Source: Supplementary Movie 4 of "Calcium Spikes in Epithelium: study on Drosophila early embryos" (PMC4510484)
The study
The authors film cytosolic calcium in the outer epithelial layer of living early Drosophila embryos, around gastrulation, by spinning disc confocal microscopy, and test chemical and physical treatments.

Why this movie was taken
It compares embryos injected with calcium chloride solutions of different concentrations in the extracellular space, between the cells' plasma membrane and the surrounding envelope. Four panels, one embryo each, labelled with the injected concentration: 0 mM (water control) top left, 100 mM top right, 50 mM bottom left, 1000 mM bottom right. Green is a calcium sensor, brighter when calcium rises; probably the injected dye calcium green dextran, but the caption does not say, and GCaMP3 was also used in the study. Each panel has its own clock: about 12 s per frame for 0 mM, 15 s for 50 mM, 6 s for 100 and 1000 mM, ending at 14.2, 17.4, 7.1 and 7.1 min. Delay after injection, exact stage and orientation are not given for this movie. No scale bar.

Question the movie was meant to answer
How does the calcium signal in the cells behave over time at each injected calcium concentration?

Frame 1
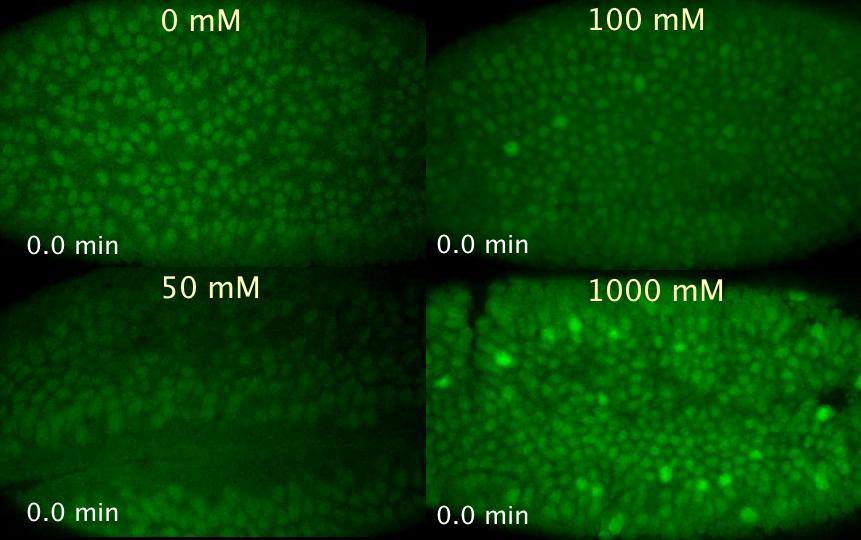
The early fly embryo is a single-layered epithelium, its cells joined side by side and lying under a vitelline envelope, with a thin fluid-filled perivitelline space between them. Animal cells generally keep cytosolic calcium near 100 nM by pumping it out or into the endoplasmic reticulum, so opening membrane channels or store-release channels raises it quickly. Adding calcium chloride to the perivitelline space steepens the inward gradient and tests whether cells hold their resting level or admit calcium, singly or together. At 1000 mM the solution is also strongly hyperosmotic, so water loss or damage could contribute.

At the start, most cells in all four embryos look quiet. Each contributes one rounded spot of sensor, probably its nucleus. The water control has no outstanding cells, and the 50 mM embryo is dim, with a smooth band along its length that may be a furrow or out-of-focus tissue. In the 100 mM embryo a few isolated cells are brighter, while at 1000 mM many scattered cells are, with neighbours unaffected, suggesting cell-autonomous calcium rises. A deep cleft there, perhaps the cephalic furrow, suggests gastrulation is under way. The higher overall signal at 1000 mM could mean raised calcium or simply more sensor.

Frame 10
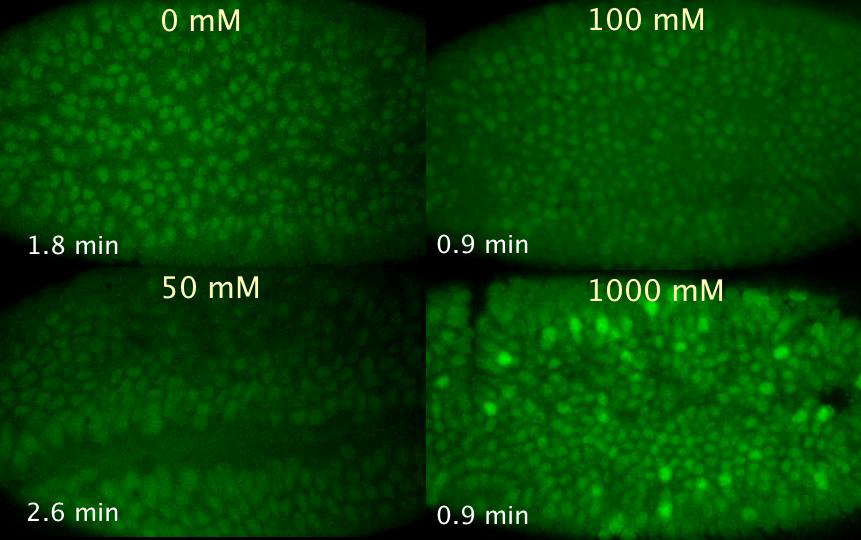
Single cells at 100 mM are firing brief, self-limiting calcium spikes. The cells bright at the start fade at different times, others light up in their place for a few tens of seconds at most, and by 0.9 min nearly all are quiet. Pumps evidently restore resting calcium quickly, and because neighbours do not follow, little signal seems to pass between cells. Whether each spike is entry through plasma-membrane channels or release from the endoplasmic reticulum cannot be told here.

At 1000 mM, far more cells are active and several stay bright throughout, while new ones switch on and a few dim. Entry there probably outlasts or outpaces removal, though osmotic injury could also sustain it.

Water-injected cells show no spikes, so injection alone does not trigger them over these minutes. Nor do cells at 50 mM; instead the cell rows flanking the smooth band draw closer, supporting a closing furrow, possibly the ventral one, although a focus change could contribute.

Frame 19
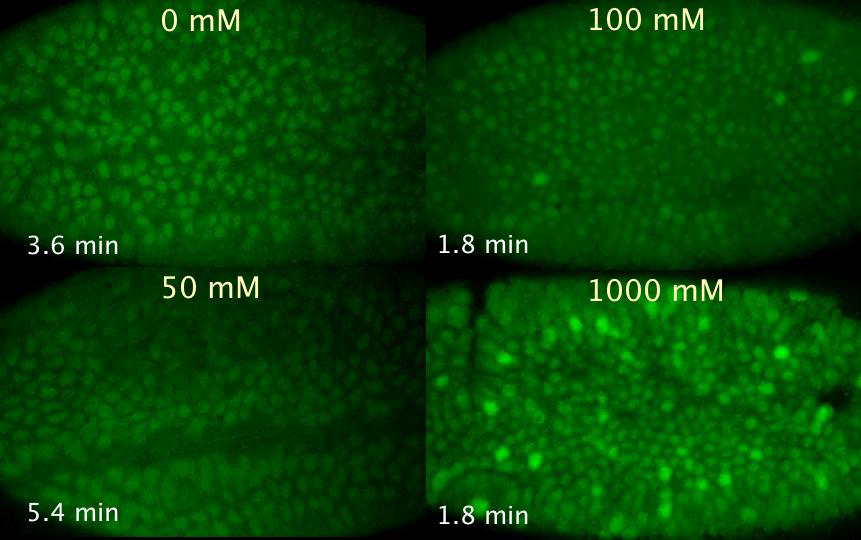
Cells at 100 mM keep firing, but the spikes move from cell to cell. One cell lights at 1.0 min and fades, two well-separated cells rise by 1.4 min and have subsided by 1.8 min, and four bright spots then stand out elsewhere. Bright phases mostly last about 10 to 30 s, so each cell probably opens a calcium pathway stochastically and then clears the load; the scattered order argues against a spreading wave.

At 1000 mM, two nearby cells that were quiet at 0.9 min switch on one after the other by 1.4 min and stay on, while most earlier bright cells remain lit. Onset takes seconds but recovery is slow, suggesting that influx matches or exceeds pumping there, or that injury impairs removal.

Water-control cells still show no spikes. At 50 mM one cell beside the band is brighter at 4.8 min, just after a 0.8 min gap in the clock, and is back among its neighbours by about 5.8 min: a possible weak spike, and a reminder that brief ones could fall between time points. The 50 mM band keeps narrowing as flanking cells converge, strengthening the furrow reading and suggesting morphogenesis continues.

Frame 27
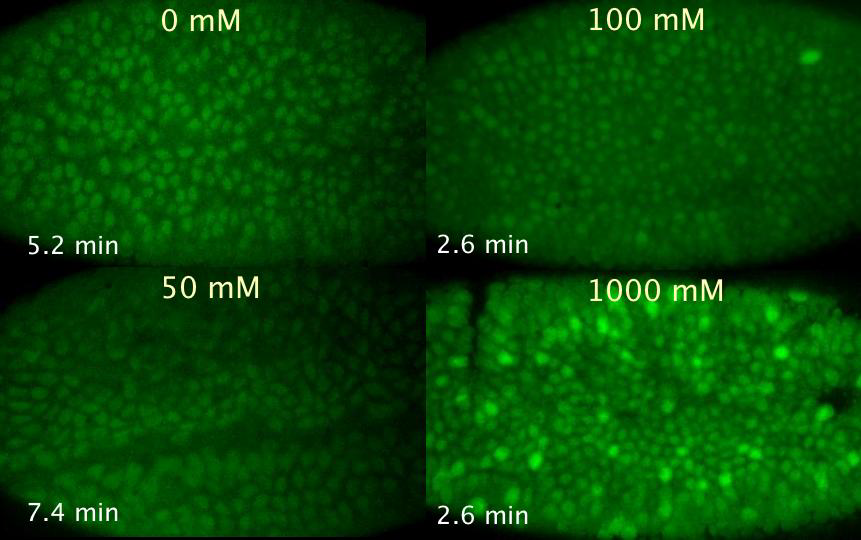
One cell at 100 mM now breaks the pattern of brief spikes. An elongated cell near one end of the embryo is already raised at 1.8 min, brightens by 2.1 to 2.2 min and is still bright at 2.6 min, well beyond the 10 to 30 s typical so far. Its calcium entry or release probably outlasts clearance, or recurs before recovery. The other three cells bright at 1.8 min fade, and two others, far apart, fire around 2.1 to 2.5 min and subside at different times. Clearance therefore still works in most cells, with no sign of spread to neighbours.

At 1000 mM, single cells on either side of the cleft switch on by 2.1 min. Many older bright cells persist, but a few slowly dim, suggesting that some can still remove calcium despite the heavy load.

Water-control and 50 mM cells show no visible spikes in this interval. The 50 mM band is still narrowing, consistent with continued furrow closure.

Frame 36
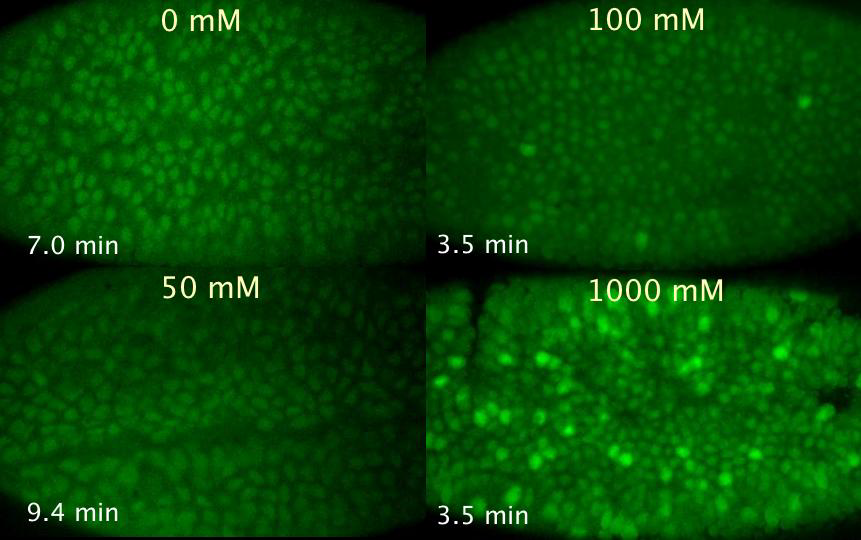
The long-active cell at 100 mM does recover: its sensor signal falls from 2.6 min and is near baseline by about 3.2 min, after more than a minute. Its pumps therefore still work, and the calcium source was probably prolonged rather than clearance permanently lost. After a nearly quiet spell, an edge cell fires at 3.2 min and subsides, then three widely separated cells are lit by 3.5 min, so firing remains sporadic. One of the three lies where a cell fired at 2.1 to 2.5 min and is probably the same cell, so recovery seems to leave a cell able to fire again within about a minute.

At 1000 mM, active cells increasingly form small groups. Several neighbours near the cleft brighten by 2.8 to 3.0 min, another cell joins nearby by 3.4 min, and by 3.5 min two long-active cells each have a newly bright neighbour. This weakens the earlier picture of purely isolated activation. Local spread through junctions or a released signal is possible, but so is shared exposure or injury, or chance at this density; no wave travels onward.

Water-control and 50 mM cells still show no spikes, while the 50 mM band narrows to a thin groove, fitting continued furrow closure.

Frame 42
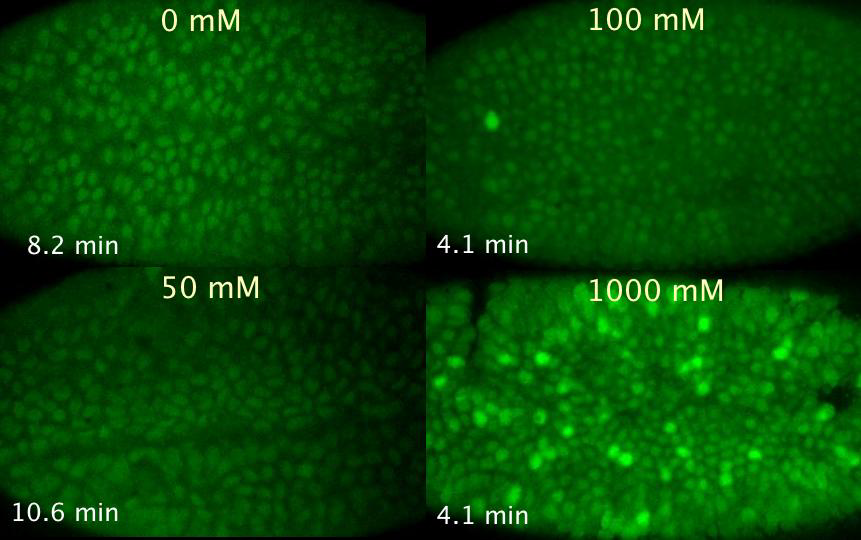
One cell at 50 mM now shows a clear calcium rise. A lone cell near the groove jumps in brightness between 9.4 and 9.6 min, falls only partly by 9.8 min and is still above its neighbours at 10.6 min. Onset within one time point with a slow decline means that calcium entry or release is prolonged here, or clearance slow; the neighbours stay quiet. The water control still shows no such event.

At 100 mM, two of the three cells lit at 3.5 min clear most of their calcium by 3.7 min. The third, the one that seems to fire for a second time, peaks around 3.6 to 3.7 min, then its signal becomes a streak toward the embryo's edge and fades by 4.1 min. Calcium probably fills the length of this tilted columnar cell, though an adjoining cell could contribute. Another cell near the embryo's end lights abruptly by 3.9 min and stays bright, without recruiting neighbours.

At 1000 mM, most active cells persist. A quiet cell switches on by about 4.0 min, while another becomes elongated and dimmer, so activation and partial recovery continue side by side.

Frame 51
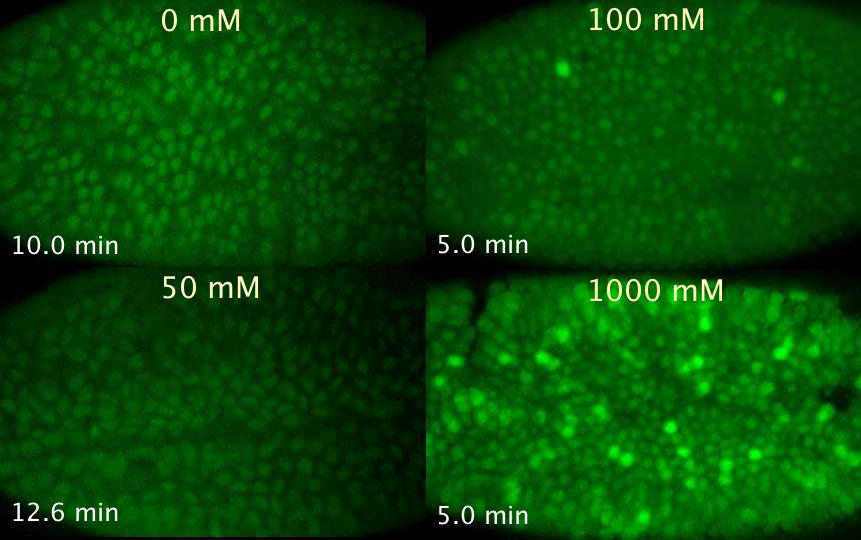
Cells at 100 mM keep cycling through rise and recovery, with calcium passing its threshold in one cell after another. The cell lit near the embryo's end at 4.1 min holds until 4.2 min, is almost quiet by 4.4 min and is at baseline soon after. Toward the opposite end, one cell and another at the embryo's edge have lit by 4.4 min and subside by about 5.0 min. A cell several cell widths from the first starts at 4.8 min and is strong by 5.0 min, when a second one also lights at the far end, at the position of a brief spike at 1.8 min and so probably in the same cell. These distances again favour independent triggers over a travelling signal.

At 1000 mM, a cell near the cleft switches on by 4.6 min but is already dimming by 5.0 min, while another, deeper in the field, brightens over the same time and stays high. A touching pair active at 4.1 min gradually loses its signal. Some cells there therefore probably still pump calcium out, which argues against irreversible injury in all of them, although sensor leakage could also dim a cell.

Water-control cells show no clear spikes. No new cell fires at 50 mM; the one that rose at 9.6 min fades slowly and is still slightly above its neighbours at 12.6 min, so its recovery takes minutes.

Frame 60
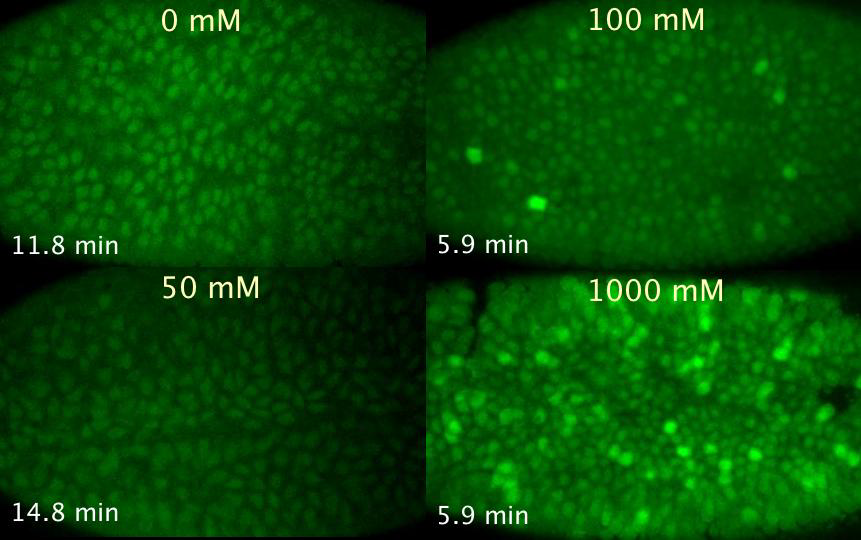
Calcium firing at 100 mM picks up across the whole embryo, with some of the strongest rises near one end. There, a weak cell appears by 5.2 min, a stronger one by 5.3 min that fades by 5.8 min, then others a few cell widths away around 5.4, 5.6 and 5.8 min; the last two are still bright at 5.9 min. About as many cells light in the opposite half over the same time, so more cells are lit at 5.8 to 5.9 min than at any earlier time. The order zigzags and skips cells between them, so this is not a simple wave. Calcium reaching more cells, rising sensitivity or chance could raise the rate. One cell toward the opposite end, lit since 5.0 min, stays raised throughout after firing only briefly at 1.8 min, so durations vary even at one position, probably within one cell.

At 1000 mM, an elongated cell or touching pair lights by about 5.6 min and a small group brightens elsewhere, while several older active cells dim, so partial recovery continues.

Water-control and 50 mM cells show no clear spikes. The 50 mM groove becomes hard to see between flanking cells, consistent with nearly complete closure.

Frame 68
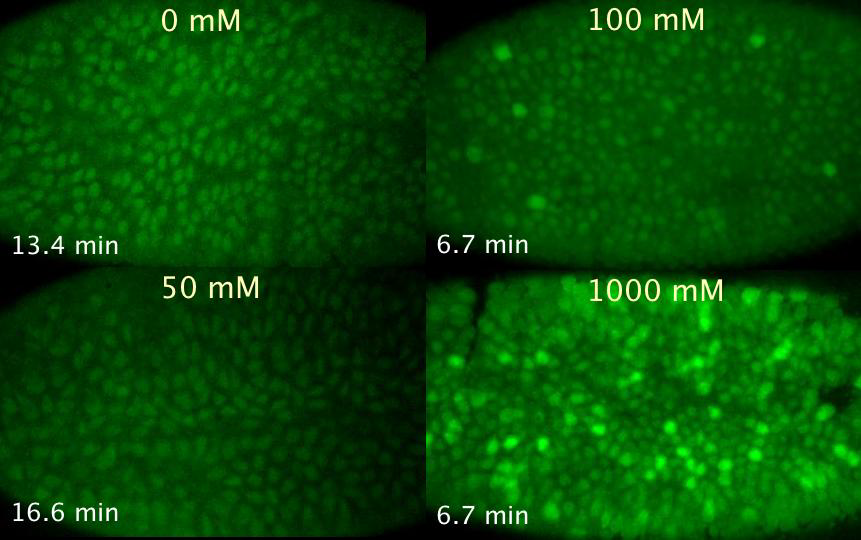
Cells at 100 mM keep firing far apart while earlier ones recover. The two bright cells near one end hold until about 6.2 min and then decay slowly, still partly raised at 6.7 min; their pumps still work, but removal takes tens of seconds. The weak cell that fired there at 5.2 min, or one at the same place, fires again around 6.1 to 6.4 min, about a minute after its first spike. By 6.3 min another cell lights, and by 6.6 to 6.7 min others are lit toward both ends, too far apart to suggest a single spreading wave.

At 1000 mM, recruitment outpaces recovery in parts of the field. Several scattered cells on the cleft side switch on by about 6.3 min, a touching pair or elongated cell lights by 6.4 min, and more join by 6.6 min, most staying bright. An older pair dims, so some clearance continues. Influx probably still challenges cells that had coped until now.

Water-control and 50 mM cells show no clear spikes, and the 50 mM groove is no longer distinct, fitting closure.

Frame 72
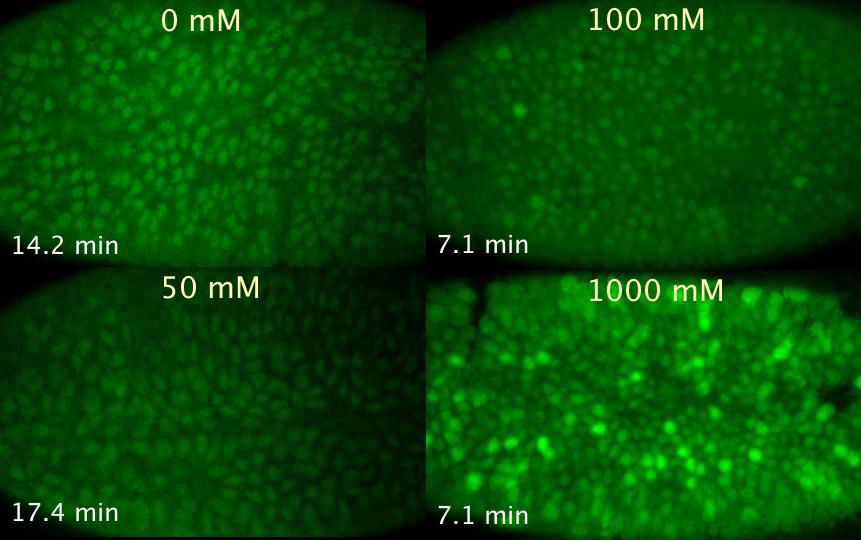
Most of the 100 mM cells lit at 6.7 min lower their calcium over the next half minute: those toward both ends are still raised at 6.9 min and weak or fading by 7.1 min, while one peaks at 6.9 min and only then dims. As they recover, a separate cell toward the opposite end begins to rise at 7.0 min. Even after seven minutes, removal still returns single cells toward rest while new triggers appear elsewhere.

At 1000 mM, a large round cell switches on by 6.8 min and stays bright. Between 6.8 and 7.0 min, quiet cells beside already active ones also light. Local influence is possible, but over the whole movie newly active cells lie beside active ones only slightly more often than random placement would give, so chance or shared exposure may suffice. A few cells near the cleft dim, but most hold, so calcium load probably still exceeds clearance in many cells.

Water-control and 50 mM cells stay quiet. Overall, responses go from none, to one clear and one possible rise, to repeated transients, to numerous rises lasting minutes. With one embryo each, uneven sampling and uncontrolled osmolarity, this supports concentration dependence without proving that calcium alone drives it.

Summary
The early fly embryo's epithelial cells hold cytosolic calcium low, generally by pumping it out or into the endoplasmic reticulum, against a gradient that injected calcium steepens. Water-injected cells show no clear spikes through 14.2 min, although their vitelline fluid normally already contains about 5 mM calcium (PMC3629559). At 50 mM, cells stay quiet through 17.4 min except for a possible weak spike at 4.8 min and one clear rise at 9.6 min that fades over about three minutes, while flanking cells converge and the central band narrows to a groove (0.0 to 10.6 min) and almost vanishes by 14.8 min, probably ventral furrow closure. At 100 mM, scattered single cells fire throughout 7.1 min, roughly 70 rises in all, some faint, most often around 5.8 min. A typical rise lasts about 24 s, two last a minute or more, a few positions fire twice, and neighbours rarely follow, so triggering is mostly local and clearance works. At 1000 mM, many cells are raised from the start and more join. Many stay high for minutes, but of the cells brightest at 0.0 min about half remain so at 4.1 min and a third at 7.1 min. Calcium load there probably outpaces removal in many cells, but osmotic injury could contribute.

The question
Partly answered. Calcium behaviour differs with injected concentration: no clear spikes at 0 mM (0.0 to 14.2 min), one clear prolonged rise (9.6 min) and one possible brief one (4.8 min) at 50 mM, repeated mostly transient single-cell rises at 100 mM (different cells lit at 0.0, 1.8, 4.1 and 5.9 min, most recovered by 7.1 min), and numerous rises lasting minutes at 1000 mM, the number of bright cells roughly doubling from 0.0 to 7.1 min. Neither a threshold nor cause is established: there is one embryo per concentration, slower sampling at 0 mM and slower, gapped sampling at 50 mM, unknown delay after injection, and no matched control for osmolarity or chloride. Isolated bright cells also appear in another movie of this study that carries no treatment label, so added calcium may raise the rate of a spontaneous event rather than create it.

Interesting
1. Single cells at 100 mM fire while neighbours stay quiet, and firing seems to repeat at some positions, about a minute apart in two cases. In wounded, older fly embryos, calcium instead spreads several cell rows through gap junctions (PMC3629559), so these rises may be too small or of the wrong kind to cross, or coupling may be low at this stage. I am fairly sure of the pattern, unsure of the cause. Test with faster imaging, channel blockers, store depletion and dye-coupling assays.

2. At 1000 mM, newly active cells sometimes appear beside active ones (3.5 and 6.8 to 7.0 min). Over the movie, 9 of 69 newly active cells lay within about one cell spacing of an active cell, against about 5 expected for random quiet cells, too small an excess to rule out chance. Junctional spread, a released signal or shared injury remain possible. Confidence is low. Repeat the count in more embryos, then block gap junctions or degrade extracellular ATP, adding a membrane-damage dye.

3. The 0 and 50 mM tissues flow by several cell widths over 14 to 17 min, while the 1000 mM cells shift by only about a seventh of a cell spacing in 7 min, roughly a tenfold lower rate if the magnification is the same. Strong calcium or osmotic stress may stall morphogenesis, but the 100 mM embryo also moves slowly and stage and view differ, so confidence is low. Track membranes in stage-matched embryos given calcium chloride or osmolarity-matched magnesium chloride or sucrose.

